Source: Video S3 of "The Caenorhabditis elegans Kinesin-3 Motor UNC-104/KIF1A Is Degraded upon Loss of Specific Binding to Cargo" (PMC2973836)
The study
The authors use worms with different changes in the lipid-binding PH domain of UNC-104, a motor that carries synaptic vesicles, and examine cargo transport and the motor itself.

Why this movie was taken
It is one of three movies comparing genotypes (wild type, unc-104(e1265) and this one). The animal is unc-104(e1265tb120), whose motor carries two PH-domain changes, D1497N and M1540I. GFP::RAB-3, a synaptic vesicle marker, is expressed in mechanosensory neurons; brighter signal means more marker. An anterior mechanosensory neuron was filmed in a live young adult immobilised with levamisole, on a spinning disk confocal with a 100x objective. Single panel, greyscale. The methods give 6-7 frames per second; no clock or scale bar is printed, and the file contains many repeated frames. Which end of the process faces the cell body is not marked.

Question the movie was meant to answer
Do GFP::RAB-3 particles move along the neuronal process in this genotype, and if so how many, in which directions and how fast?

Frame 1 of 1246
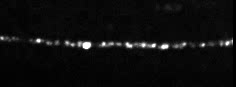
A touch receptor neuron is carrying synaptic vesicle cargo along its thin process, a cable of microtubules leading from the cell body to distant synapses. RAB-3, a lipid-anchored small GTPase, sits on vesicles and their precursors, so GFP::RAB-3 reports where this cargo is. In wild-type axons, UNC-104 walks toward microtubule plus ends, away from the cell body, while dynein generally drives return traffic. UNC-104's tail PH domain binds phosphoinositides, notably PI(4,5)P2, helping the motor hold its cargo and, from work on kinesin-3, cluster into a processive form. D1497N, the e1265 change, weakens this system; M1540I in the same domain may compensate, and the movie tests whether cargo moves with both changes present.

At the start, the process already contains abundant RAB-3 membrane, so at least some cargo has entered and spread along this stretch. Discrete puncta of very unequal brightness line the process, with dimmer signal between many of them and a few nearly empty gaps. The dim spots could be single carriers or small groups; the brightest bodies, including one much larger than its neighbours, are probably clusters of stalled or stored vesicles. One frame cannot tell paused from travelling cargo, nor which way any is heading.

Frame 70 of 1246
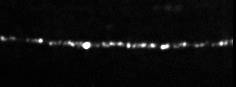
The neuron is moving part of its vesicle cargo while holding another part in place, so the double-mutant motor has not left RAB-3 traffic frozen. The largest RAB-3 body and the elongated cluster farther along stay anchored, which supports the earlier reading of stalled or stored vesicles and shows that the neuron itself is not sliding. Between these fixed points, smaller puncta rearrange: beside the largest body, separate puncta gather into one bright spot that then spreads and divides again.

One carrier can be followed where few vesicles crowd it, in the dim gap beyond the bright punctum on the far side of the largest body. A compact spot at the gap's outer edge sets off toward that punctum, leaves part of its signal behind, crosses the gap within about 20 frames and stops just short of the punctum. It covers about one and a half widths of the largest body in roughly a second (the file repeats each image three or four times, so about 22 frames last one second). A short motor run fits this better than diffusion. Elsewhere overlap in so thin a process hides single carriers. Movement alone does not show how much UNC-104 function M1540I restores.

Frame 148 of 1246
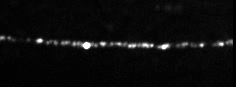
The neuron keeps exchanging RAB-3 cargo around a set of holding sites, with no obvious net filling or emptying of this stretch. The largest body is still fixed, and so are the bright punctum before it and the punctum just short of the second-largest cluster. That cluster needs a correction: only its core is anchored. Its side extension disappears, leaving a round body, and later signal flanks it again, consistent with carriers leaving, arriving or passing close by.

Between the two large bodies, part of the change is carriers passing in opposite directions. From one crowded group, a punctum moves toward the largest body by a little over that body's width in about 30 frames, while another moves the other way by a similar distance in less time. Neighbouring spots that trade brightness are therefore partly traffic, not only pausing in place. Vesicles probably also pause repeatedly at the same places, perhaps at microtubule ends, where synaptic vesicle precursors often pause in another C. elegans axon (PMC7873188). With the axon's polarity unmarked, neither direction can be assigned to UNC-104 or dynein.

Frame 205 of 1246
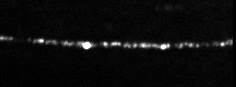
The neuron is loosening some cargo groups that had looked settled, while its two largest RAB-3 bodies stay anchored. The punctum just short of the second-largest body, which I called fixed, was only held temporarily: it broadens and shifts toward that body, and RAB-3 signal now fills the gap between them. Beyond that body, a compact punctum fades into several dim spots, the brightest of which lie closer to the body than before. The bright punctum before the largest body keeps its core but gains dimmer neighbours on one side.

The carrier that had set off toward the largest body probably continues as a faint trace and reaches that body's flank by about frame 190, at slightly under one body width per second, a steady pace that suggests a motor. Elsewhere between the bodies, the pair of spots again trades brightness and a broader group repeatedly tightens and loosens around a lasting core. Some vesicles are probably held by weak, reversible tethering, so motors can pull them free and later arrivals can replace them; jitter could explain part of this. The motor responsible, UNC-104 or dynein, stays unassigned because polarity is unmarked.

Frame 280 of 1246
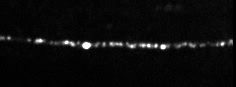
The neuron sends RAB-3 carriers through the dim gap in both directions at once, so the gap is a passage rather than a break in the track. One faint carrier enters from the gap's outer edge, crosses and reaches the bright punctum on the far side of the largest body in about 45 frames, roughly five widths of that body in about two seconds. Another leaves the punctum's edge and moves outward more slowly, under one width per second, and the two meet midway without stopping. A third spot drifts outward, then turns back and settles near the punctum. The sustained, opposite movements point to motors: UNC-104 probably drives one sense and dynein the other, but unmarked polarity leaves open which is which.

The bright punctum keeps its core while a close neighbour repeatedly appears and disappears on its gap side, which supports reversible holding there. Between this punctum and the largest body, scattered dim signal gathers into a bright group, spreads, then tightens into a bright spot with smaller companions. Between the two large bodies, the pair of spots I described as persistent merges into one uneven cluster. The two large bodies do not move.

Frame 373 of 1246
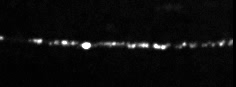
The neuron is now adding RAB-3 cargo to a holding site rather than only exchanging it. On the side of the second-largest body facing the largest one, a modest punctum gives way to a bright neighbour that stays pressed against that body, while a gap opens between this pair and the adjacent row of puncta. Carriers from that row have probably advanced and stalled there. This hints at local movement toward the second-largest body, but I cannot follow a carrier across, so arrival from the other side or tightening of nearby vesicles remains possible.

Cargo is also held reversibly beside the bright punctum on the far side of the largest body: its companion separates, brightens, then rejoins it. Beyond this, the spot bordering the dim gap disappears. The bright spot before the largest body mostly persists, then shifts slightly away as its surroundings resolve into separate puncta. Retention and mobility therefore coexist, but UNC-104 and dynein contributions remain unseparated.

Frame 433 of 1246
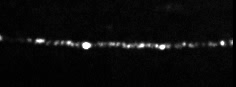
The neuron has released much of the cargo it had just added, so the gain beside the second-largest body was temporary storage, not lasting accumulation. The bright neighbour pressed against that body dims and separates, leaving a rounder core, while small puncta refill the gap to the adjacent row. Vesicles probably detached and dispersed, although I cannot tell which way they went.

The bright spot before the largest body, which I said mostly persisted, splits, and one part sets off along the process away from the largest body. This carrier can be followed in successive frames until it reaches the bright punctum beyond: it covers about two and a half widths of the largest body in some 60 frames, at close to one width per second, and that punctum then lengthens as the carrier merges with it and a neighbour joins on its gap side. Such steady progress over several seconds is what a processive motor would give, and it is hard to explain by diffusion or exchange among vesicles. With the axon's polarity unmarked, UNC-104 and dynein remain equally possible drivers. The largest body stays anchored.

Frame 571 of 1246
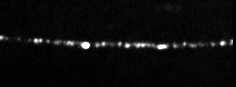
The neuron carries one vesicle package past a holding site and on through the dim gap. The carrier that merged with the bright punctum beyond the largest body re-emerges on its gap side by about frame 460 and moves steadily to the gap's outer edge by about frame 560. Since leaving the spot beside the largest body it has covered seven to eight widths of that body in eight to nine seconds, almost always away from it, so it passed a crowded cluster without being captured. A fainter spot leaves the cluster behind it, slows and comes to rest partway across the gap. Processive transport therefore works in the double mutant, although unmarked polarity hides whether UNC-104 or dynein drives it.

Between the two large bodies, a bright punctum broadens and gives way to a real gap, then signal returns and tightens at nearly the same place. Something local, perhaps a microtubule end or a docking patch, may make carriers pause there, although chance crowding could also put vesicles back. The second-largest body is again compact before it lengthens on the side away from the largest body, so it can gain cargo on either flank.

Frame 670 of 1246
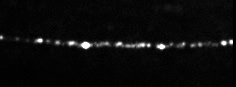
The neuron runs cargo both ways between the second-largest body and the bright body near the far end. A carrier leaves the second-largest body's far flank as a bright spot, passes a fixed punctum and reaches the far-end body by about frame 619, five to six widths of the largest body in about 50 frames, or over two widths per second. As it arrives, another leaves the far-end body the opposite way and advances at about one width per second through the dimmer puncta for the rest of this interval. The two senses thus differ more than twofold in speed, as different motors could produce, but without polarity I cannot name which is UNC-104.

The neuron also disperses the cargo it had regathered between the two large bodies: the bright punctum there stays compact at first, then blends into a row of weaker puncta, while on the side of the largest body a single spot splits and later tightens again. This weakens my claim that the site itself lasts. The row facing the second-largest body now ends sharply as the dim signal between them clears. That body's far-side extension comes and goes around a fixed core.

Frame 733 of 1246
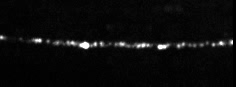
The neuron keeps one carrier moving steadily toward the second-largest body while cargo gathers on the flanks of both large stores. The carrier that left the far-end body advances about two and a half widths of the largest body in this interval, crossing puncta that do not move, including a bright fixed one, without being stopped. Its pace stays close to one width per second, as expected of a processive motor.

Vesicles gather on the largest body's side facing the bright punctum beyond, first as dim signal and then, at the end, as a bulge merging with the body. They probably came from the adjacent row, though I see no single carrier arrive and overlap could mimic docking. The second-largest body gains a far-side extension that lasts through several successive views while the small spot next to it disappears, consistent with that cargo joining it. Just off the largest body's other flank, dim signal gives way to a bright punctum, spreads, then resolves into two compact puncta. Near the far end, a bright punctum weakens into a row of smaller ones. Storage and long-range movement thus occur together in the double mutant, but the motor behind each movement stays unassigned.

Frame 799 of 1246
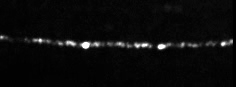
The neuron brings the carrier from the far end up to the second-largest body, which it reaches by about frame 765 after nearly seven widths of the largest body in about seven seconds. Some 20 frames later a faint punctum leaves that body's opposite flank, heading on toward the largest body, so the carrier probably passes the store rather than being kept, although another vesicle could have been released instead.

The neuron also takes back the cargo it had just added to both large stores, so those flank gains were brief docking or passing traffic. The largest body loses its bulge gradually and ends nearly round. The second-largest sheds its far-side extension early, which weakens my suggestion that this cargo had joined it. On the largest body's other flank, the two compact puncta blur, tighten into one bright spot and then loosen again. Near the far end, dispersed vesicles regather into a compact punctum.

In the dim gap, the spot that came to rest there creeps toward the bright punctum several times more slowly than the travelling carriers, so weak tethering, diffusion or a poorly engaged motor is more likely than a normal run.

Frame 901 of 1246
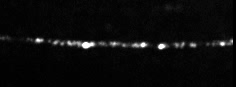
The neuron moves a carrier from the second-largest body's side toward the largest one. The faint punctum that left the second-largest body joins the bright cluster partway between the two by about frame 815. A punctum then leaves the cluster's other side and advances about two and a half widths of the largest body by the end, somewhat below one width per second. It is probably the same carrier after a brief hold, though the cluster hides the link. Its steady progress in one sense fits a motor run with pauses better than unequal exchange among crowded vesicles.

The neuron is also loading RAB-3 cargo onto the largest store from the side facing the second-largest body. A separate punctum brightens just off that flank, signal then lies against the body, and by the end a bright bulge merges with it. Carriers have probably stalled there, though earlier bulges proved temporary. The second-largest body again gains and loses a far-side extension. Near the far end, the punctum I described as regathered disperses and regathers again, so it too is reversible. UNC-104 and dynein contributions remain unseparated because polarity is unmarked.

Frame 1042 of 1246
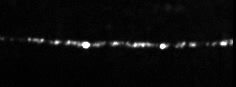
The neuron sends its fastest carriers along this stretch now, toward the far end. A faint one enters from the gap's outer edge at about frame 900, crosses the gap, passes the bright punctum and nears the largest body by about frame 960. Another leaves the region just beyond the largest body at about frame 925, runs past the second-largest body and nears the far end by about frame 1005: roughly twelve widths of the largest body in under four seconds. Both move at about three widths per second. Each is dim in any one frame but forms a straight track over time, so they are probably small carriers on sustained motor runs.

The largest store releases the cargo it had just loaded: the bulge is lost as a bright punctum appears off the same flank and moves out about two widths. Meanwhile another carrier probably moves the opposite way, slowly, from midway between the bodies toward the largest one, ending as a compact spot beside it. The bright punctum on the largest body's other side breaks into a row of puncta, so its core was also a loose cluster. Both large bodies remain anchored. Without polarity, neither sense can be assigned to UNC-104.

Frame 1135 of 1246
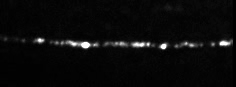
The neuron sends another carrier outward through the looser cluster. Between the largest store and that cluster, a bright punctum spreads into weak puncta, one of which probably moves into the cluster by about frame 1085. About 20 frames later a spot leaves the cluster's gap side and is well into the dim gap by the end. The pace before and after is similar, close to one width of the largest body per second, so this is probably one carrier passing through, as at frame 571. The cluster meanwhile tightens, spreads and tightens again at nearly the same place, so vesicles can regather there.

Cargo also gathers briefly on the largest store's flank facing the cluster. The brightest signal beside it appears slightly closer, and a bright spot then lies pressed against the store for several views. From about frame 1120 this spot detaches and moves away from the store, leaving a sloping bridge of signal, so the docked cargo is released toward the cluster. Between the large bodies, the punctum there breaks into a dim row. Both large cores remain anchored, and without polarity these movements cannot be assigned to UNC-104 or dynein.

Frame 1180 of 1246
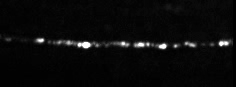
The neuron is moving a small RAB-3 carrier outward through the dim gap beyond the looser cluster, the one that had just emerged from it. Few vesicles crowd it, so it can be followed frame by frame: it travels about one and a half widths of the largest body, at close to one width per second, nears another spot farther out, and by the end only one spot remains there. Its nearly constant pace and direction match the earlier outward runs (frames 433 and 571), so a motor is much more likely than diffusion or replacement by another vesicle. It moves in the opposite sense to the slow spot at frame 799, and much faster.

Closer to the largest body, the cargo released from its flank also moves outward into the adjacent row, while fresh signal tightens into a docked punctum in its place. Between the large bodies, vesicles condense into a bright punctum that brightens without advancing, while the adjacent row dims, suggesting local capture. The second-largest body lengthens toward the largest one as nearby signal joins it. Both cores stay anchored. Without polarity, UNC-104 and dynein both remain possible drivers.

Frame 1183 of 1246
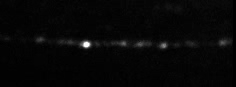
The neuron has probably not changed its cargo here. RAB-3 signal drops and smooths along the whole process at once, within two or three frames, far too fast and uniform for vesicles to leave by UNC-104 or dynein, or for GFP::RAB-3 to come off its membranes. The main stores keep their positions, so the process has not slid.

The change is most likely loss of focus, as a slight shift of the worm in depth would cause. The process blurs across its width as well as along its length, as defocus would do and averaging over time would not. The largest body stays bright because it holds by far the most RAB-3, while the dimmer neighbours fade into broad patches. Those patches therefore say nothing about where cargo spends more time. The small carrier in the dim gap and the docked punctum can no longer be resolved, so their fate is unknown.

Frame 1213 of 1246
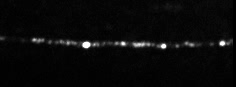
The neuron has kept its RAB-3 cargo through the dim spell: discrete puncta return along the whole process within about ten frames, roughly half a second, far too fast for motors to refill it. The second-largest body briefly looks like a ring while dim, which supports loss of focus, probably from a slight shift of the worm in depth.

Vesicles nevertheless rearranged meanwhile. The looser cluster stretches into a short row away from the largest body, a spread already visible before focus returns. The docked punctum has given way to a row of weaker puncta, and the second-largest body is compact again, while vesicles between the two bodies form an elongated, multi-part group. Both cores remain anchored, so local exchange probably continued. Individual carriers, including the one in the dim gap, cannot be matched across the blur, leaving UNC-104 and dynein unseparated.

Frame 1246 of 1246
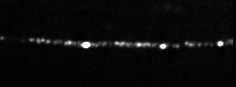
The neuron ends the movie still rearranging RAB-3 cargo. At the looser cluster, the outermost punctum separates and moves slightly into the dim gap, away from the largest body, by about a third of that body's width. Loosening of a tether or the start of a run would fit. Between the two large bodies, a bright spot spreads into a row that extends toward the largest body, while near the far end dim signal resolves into separate puncta. The bright punctum at the far end creeps slightly toward the second-largest body, perhaps slowly dragged, though slight tissue deformation could contribute.

Overall, the double mutant keeps much cargo around anchored stores but also moves carriers over long distances both ways. About ten runs cover two and a half widths of the largest body or more: six or seven from the far end toward the dim gap, mostly at 0.7-1 width per second, and four in the opposite sense at 2-3 widths per second. Crowding hides others, so this is a minimum. Unmarked polarity leaves UNC-104 and dynein unseparated, and one animal cannot measure rescue by M1540I.

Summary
The touch neuron moves synaptic vesicle cargo, marked by GFP::RAB-3, along its microtubules. UNC-104 generally drives outward traffic and dynein returns it. In this double mutant, much cargo rearranges over short distances around two large anchored stores present from frame 1 to 1246, while individual carriers travel past them in both senses. Carriers cross the dim gap both ways by frame 280. One leaves the spot beside the largest body at about 370, passes the looser cluster and reaches the gap's outer edge by 560. Another runs from the second-largest body to the far end (565-619), and as it arrives one leaves the opposite way, reaching the second-largest body by 765. The fastest two run toward the far end at 900-1005. An outward carrier crosses the gap at about 1110-1175. Vesicles also repeatedly join and leave the stores' edges (gains by 373, 733 and 901, lost by 433, 799 and 1042). The dimming at 1183-1213 was loss of focus. The file repeats each image three or four times; at 6-7 images per second it covers about 52-61 seconds.

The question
Yes, GFP::RAB-3 particles move along the process in this genotype, in both directions. About ten runs span at least two and a half widths of the largest body (its width at half brightness). Six or seven go from the far end toward the dim gap (about 118-214, 202-298, 370-560, 619-769, 790-889 and 1033-1156, with a doubtful one at 931-1024), mostly at 0.7-1 width per second. Four go the other way (205-253, 565-619, 898-960, 925-1006) at about 2-3 widths per second. Crowding hides short runs, so this is a minimum. Without a scale bar, speeds in micrometres per second cannot be given; without polarity, the two senses cannot be named outward and return. In the companion movies, the same search finds more long runs in wild type (about 20) and only three, slower, in e1265, where most bright cargo stands still. Movement here is thus intermediate, consistent with partial rescue by M1540I and with e1265tb120 being the weaker of the two alleles (PMC11081264), but each movie is one animal and brightness differs between them.

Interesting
1. Runs toward the far end are two to three times faster than runs toward the gap. The two senses may use different motors, or cargo may differ in load or motor number. The difference is clear here, but its cause is a guess. Marking the cell body, with dynein or UNC-104 mutants, would show which motor drives each sense.

2. Carriers pass stores and clusters without being captured (frames 460, 700 and probably 785 and 965), while other vesicles join and leave their edges. The stores could be vesicle reserves with an exchangeable shell, or organelles that vesicles merely pass. Anchoring is certain; exchange is moderately likely. Photobleaching one store and co-labelling lysosomes would test this.

3. Vesicles regather at similar places, including the looser cluster (1135) and a site between the stores (571). Synaptic vesicle precursors often pause at microtubule ends in another C. elegans axon (PMC7873188), which might explain it; chance crowding is also possible. Confidence is low to moderate. The bright punctum near the far end is another lasting store, present through almost the whole movie, although its neighbours come and go. Labelled microtubule ends compared with kymographs would test the pausing idea.

